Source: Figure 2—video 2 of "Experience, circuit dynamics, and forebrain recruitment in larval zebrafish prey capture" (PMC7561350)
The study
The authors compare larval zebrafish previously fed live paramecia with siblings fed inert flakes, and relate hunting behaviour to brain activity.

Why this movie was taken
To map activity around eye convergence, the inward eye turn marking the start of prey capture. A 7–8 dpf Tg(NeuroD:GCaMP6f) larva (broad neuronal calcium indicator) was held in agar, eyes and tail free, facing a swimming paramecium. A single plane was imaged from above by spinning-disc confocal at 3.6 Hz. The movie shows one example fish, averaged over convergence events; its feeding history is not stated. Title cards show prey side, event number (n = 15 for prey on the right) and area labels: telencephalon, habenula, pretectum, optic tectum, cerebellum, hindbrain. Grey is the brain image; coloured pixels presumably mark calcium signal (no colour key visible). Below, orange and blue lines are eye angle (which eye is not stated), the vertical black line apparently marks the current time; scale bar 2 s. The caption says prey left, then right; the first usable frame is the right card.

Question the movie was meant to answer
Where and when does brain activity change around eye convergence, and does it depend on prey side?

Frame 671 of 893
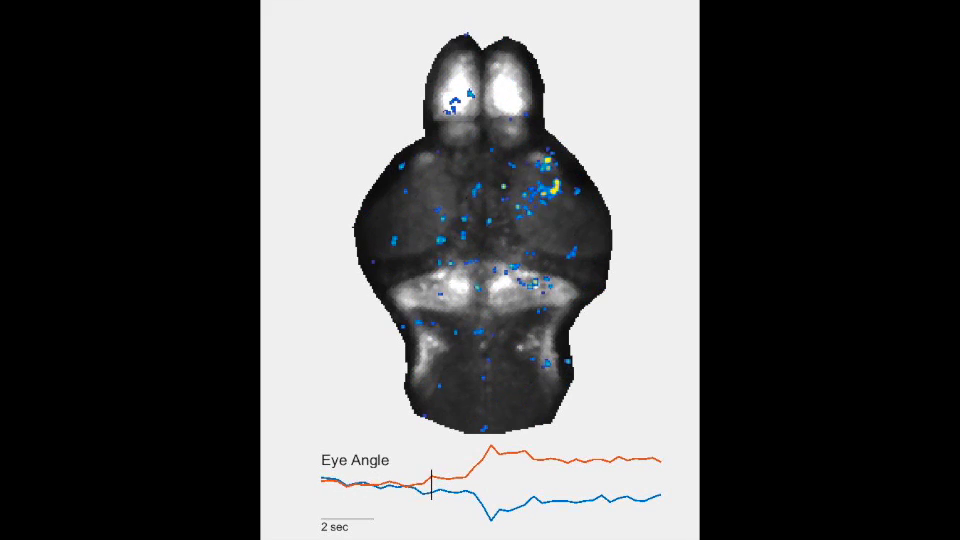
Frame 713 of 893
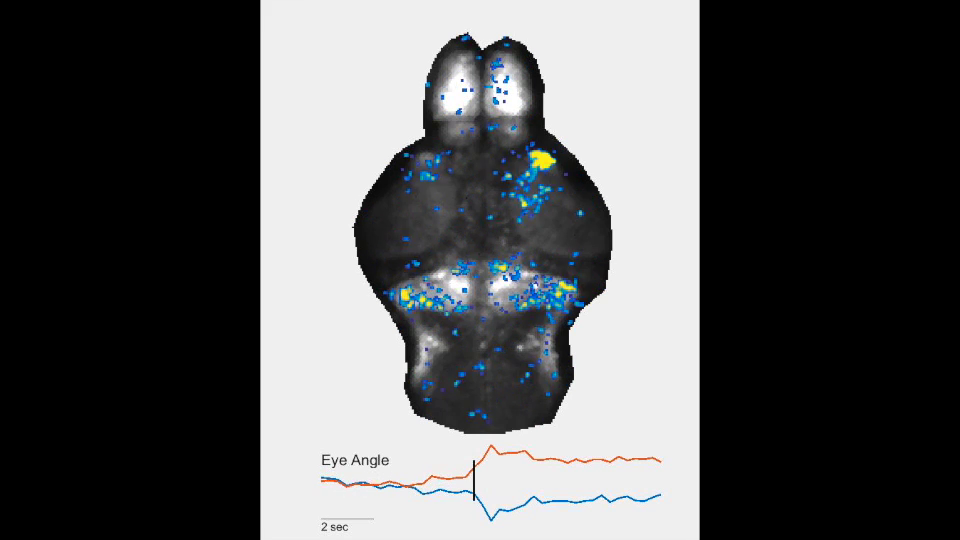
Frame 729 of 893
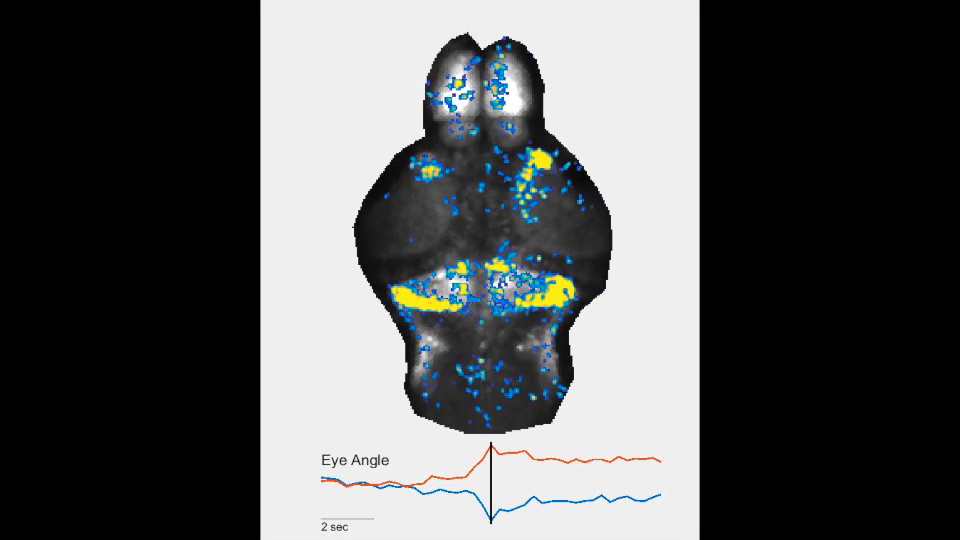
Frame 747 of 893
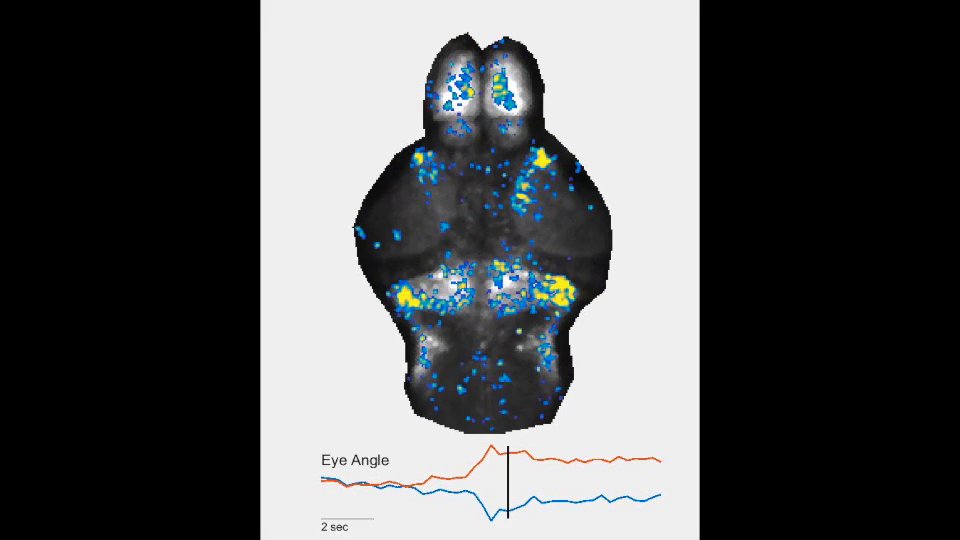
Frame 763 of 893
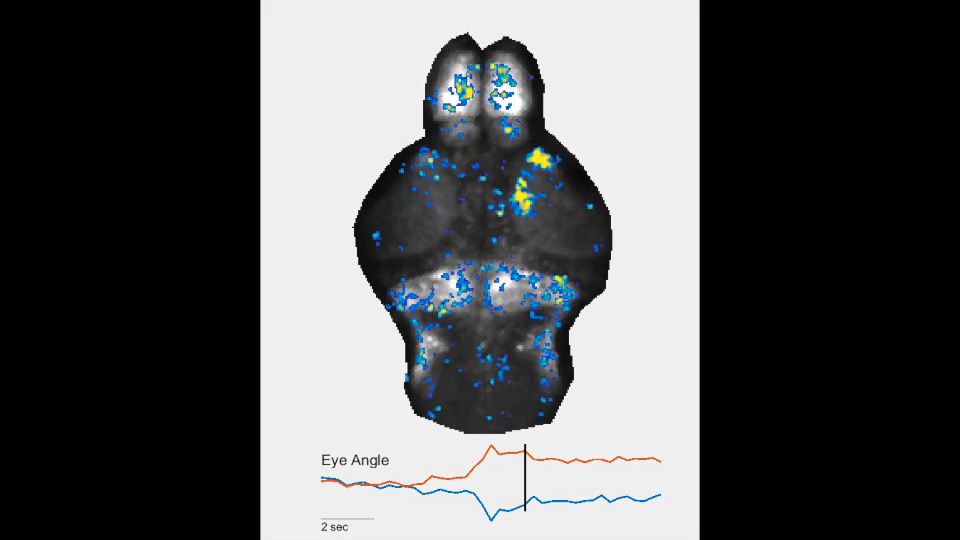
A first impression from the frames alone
Apparently the same small tectal group fires seconds before convergence and again about 1.3 s after the peak. Seen: a compact right tectal cluster appears about 4 s before peak convergence (623, 647), gives way to signals farther forward and lateral (671), then partly returns before the turn (695). At 763 a strong cluster fills in at very nearly the original site. Known: a retinotopic site should report prey position on the retina, and inward eye rotation shifts a stationary prey's image. Inference: returning to one site after the eyes have rotated suggests prey motion offset the rotation, or these neurons form an assembly reactivated during hunting and not set purely by image position. The earlier notes treated the early and late groups as separate events.

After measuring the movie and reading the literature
Visual patch stays lit around eye convergence
In the average of nine left-prey hunts from one fish, a small patch of the visual midbrain lights up about four seconds before the eyes turn in and is brightest about a second afterwards, but part of it stays lit throughout, so two separate firings are not shown and the cause is untested.

First, what could not be tested. This is one fish and one nine-event average. Whether the same cells fire, in the same events, and whether prey position corrected for eye rotation was the same, cannot be answered here. Eye angles could not be recovered from the companion movie. Cause is therefore untested.

What is seen: a patch in the right tectum appears about four seconds before peak convergence and is strongest about one second after. Seventy-one per cent of the early core lies in the late patch, against 11% for shifted copies, although 66 of 1,872 placements do as well. The late patch is more than twice as large and the Jaccard overlap is 0.24. It lies at the rostromedial to middle edge of the neuropil, not caudomedially.

The two-firings reading is not supported by the average. In 19 of 19 steps at least 40% of the early core is above threshold. There is a real dip: the late territory falls to 25% and the top colour nearly vanishes for three steps, returning before convergence. Averaging could still hide separate firings in different events.

The companion movie's experienced half, apparently the same fish (registration correlation 0.978), shows 20 bouts of this patch and its mirror partner. Eighteen of 20 occur with prey on the opposite side. The circular-shift test is clear for the left patch (0 of 224) and weak for the right (8 of 224). This favours a prey-driven site. Other measurements go against it. Only 12 of 20 bouts are wholly free of cerebellar activity, and only 2 of 6 on the left. Prey on the correct side is not sufficient: both patches are silent for long stretches with opposite-side prey. Position, distance, elevation, motion or state could all matter. I put a prey-driven site at about 60%.

With right prey (15 events), the mirror patch is active from just before convergence and remains so for about four seconds after, drifting caudally. No early cluster was found, but only two of five matching steps were measured, so this control is partial.

The source paper reports rostral tectal activity around convergence and attributes it to frontal prey; Figure 2G's window omits the early cluster. Figures 4 and 5 and supplementary files 2-3 were not opened. Muto and Kawakami show the same side-specific prey response; Bianco and Engert show assemblies around convergence; Henriques and colleagues propose feedback that could raise the late phase. What is left as new is a time course in one averaged patch, without a shown mechanism.

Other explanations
1) One or two of nine events make the early cluster and others the late one: about 40% as a contributor, compatible with the above. For: coverage jumps from 5% to 95% in one step. Not testable in a mean.
2) State-dependent gain after hunting onset, e.g. isthmic feedback (PMC6557330): about 30% as a contributor. For: late phase is larger; the mirror patch is active after convergence with right prey, about (437,189), mirror of (527,189), and stays at 32-60% coverage for about 4 s, drifting to (437,208); prey side alone does not predict video 1 activity. Against: that mirror activity begins before the peak (289), and frontal prey could explain it. Untested.
3) Hunting assembly reactivated independently of image position: about 8%. For: assemblies near convergence are known (PMC4386024); 8 of 20 video 1 bouts overlap cerebellar activity. Against: 12 of 20 do not, and 18 of 20 go with opposite-side prey. Needs single cells and trials.
4) Early cluster left over from a previous convergence: about 7%. For: telencephalon 8-15% at 563-605. Against: cerebellum 1-5%, eyes not converged.
5) Motion or display artefact: about 3%; zero shift.

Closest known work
Nearest, PMC7561350 (source, opened): same recordings, rostral tectal activity around convergence and retinotopic prey responses; the two-time pattern is not described in what I read.
PMC3678101 Muto & Kawakami 2013 (opened, passages): right tectum responds to a paramecium in the left hemifield; same ordinary phenomenon, no convergence-aligned time course of one site.
PMC4386024 Bianco & Engert 2015 (opened, passages): single-cell tectal assemblies before, during or after convergent saccades with virtual prey; shorter times, no claim tested here.
PMC6557330 Henriques 2019 (opened, passages): nucleus isthmi proposed to facilitate tectum and pretectum after hunting onset.
PMC7550190 Forster 2020 (opened, passages): anterior tectum represents close prey late in the hunt.
PMC6783268 Antinucci 2019 (opened, passages): pretectal hunting command cells.
Left as new: only the averaged time course of one patch in one fish, with no shown mechanism.

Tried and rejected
Two separate firings: not supported by the displayed average, though a real dip exists (25-40% coverage) and the average could hide separate firings in different events. Drift: none. Previous convergence: disfavoured, not excluded. Eye angle from video 1: failed. First video 1 run: out of memory. Cursor and bar reading in a check failed, redone. Right-prey early control: weaker than I first wrote, because step detection merged some early steps; of the five matching steps only two (frames 203 and 237) were measured, at 0% and 1% mirror-patch coverage, and frame 215 shows no cluster on the supplied sheet. Corrected on review: "mostly without hunting signals" did not hold per bout (12 of 20), and the earlier "never dark" wording applied only to the early core.

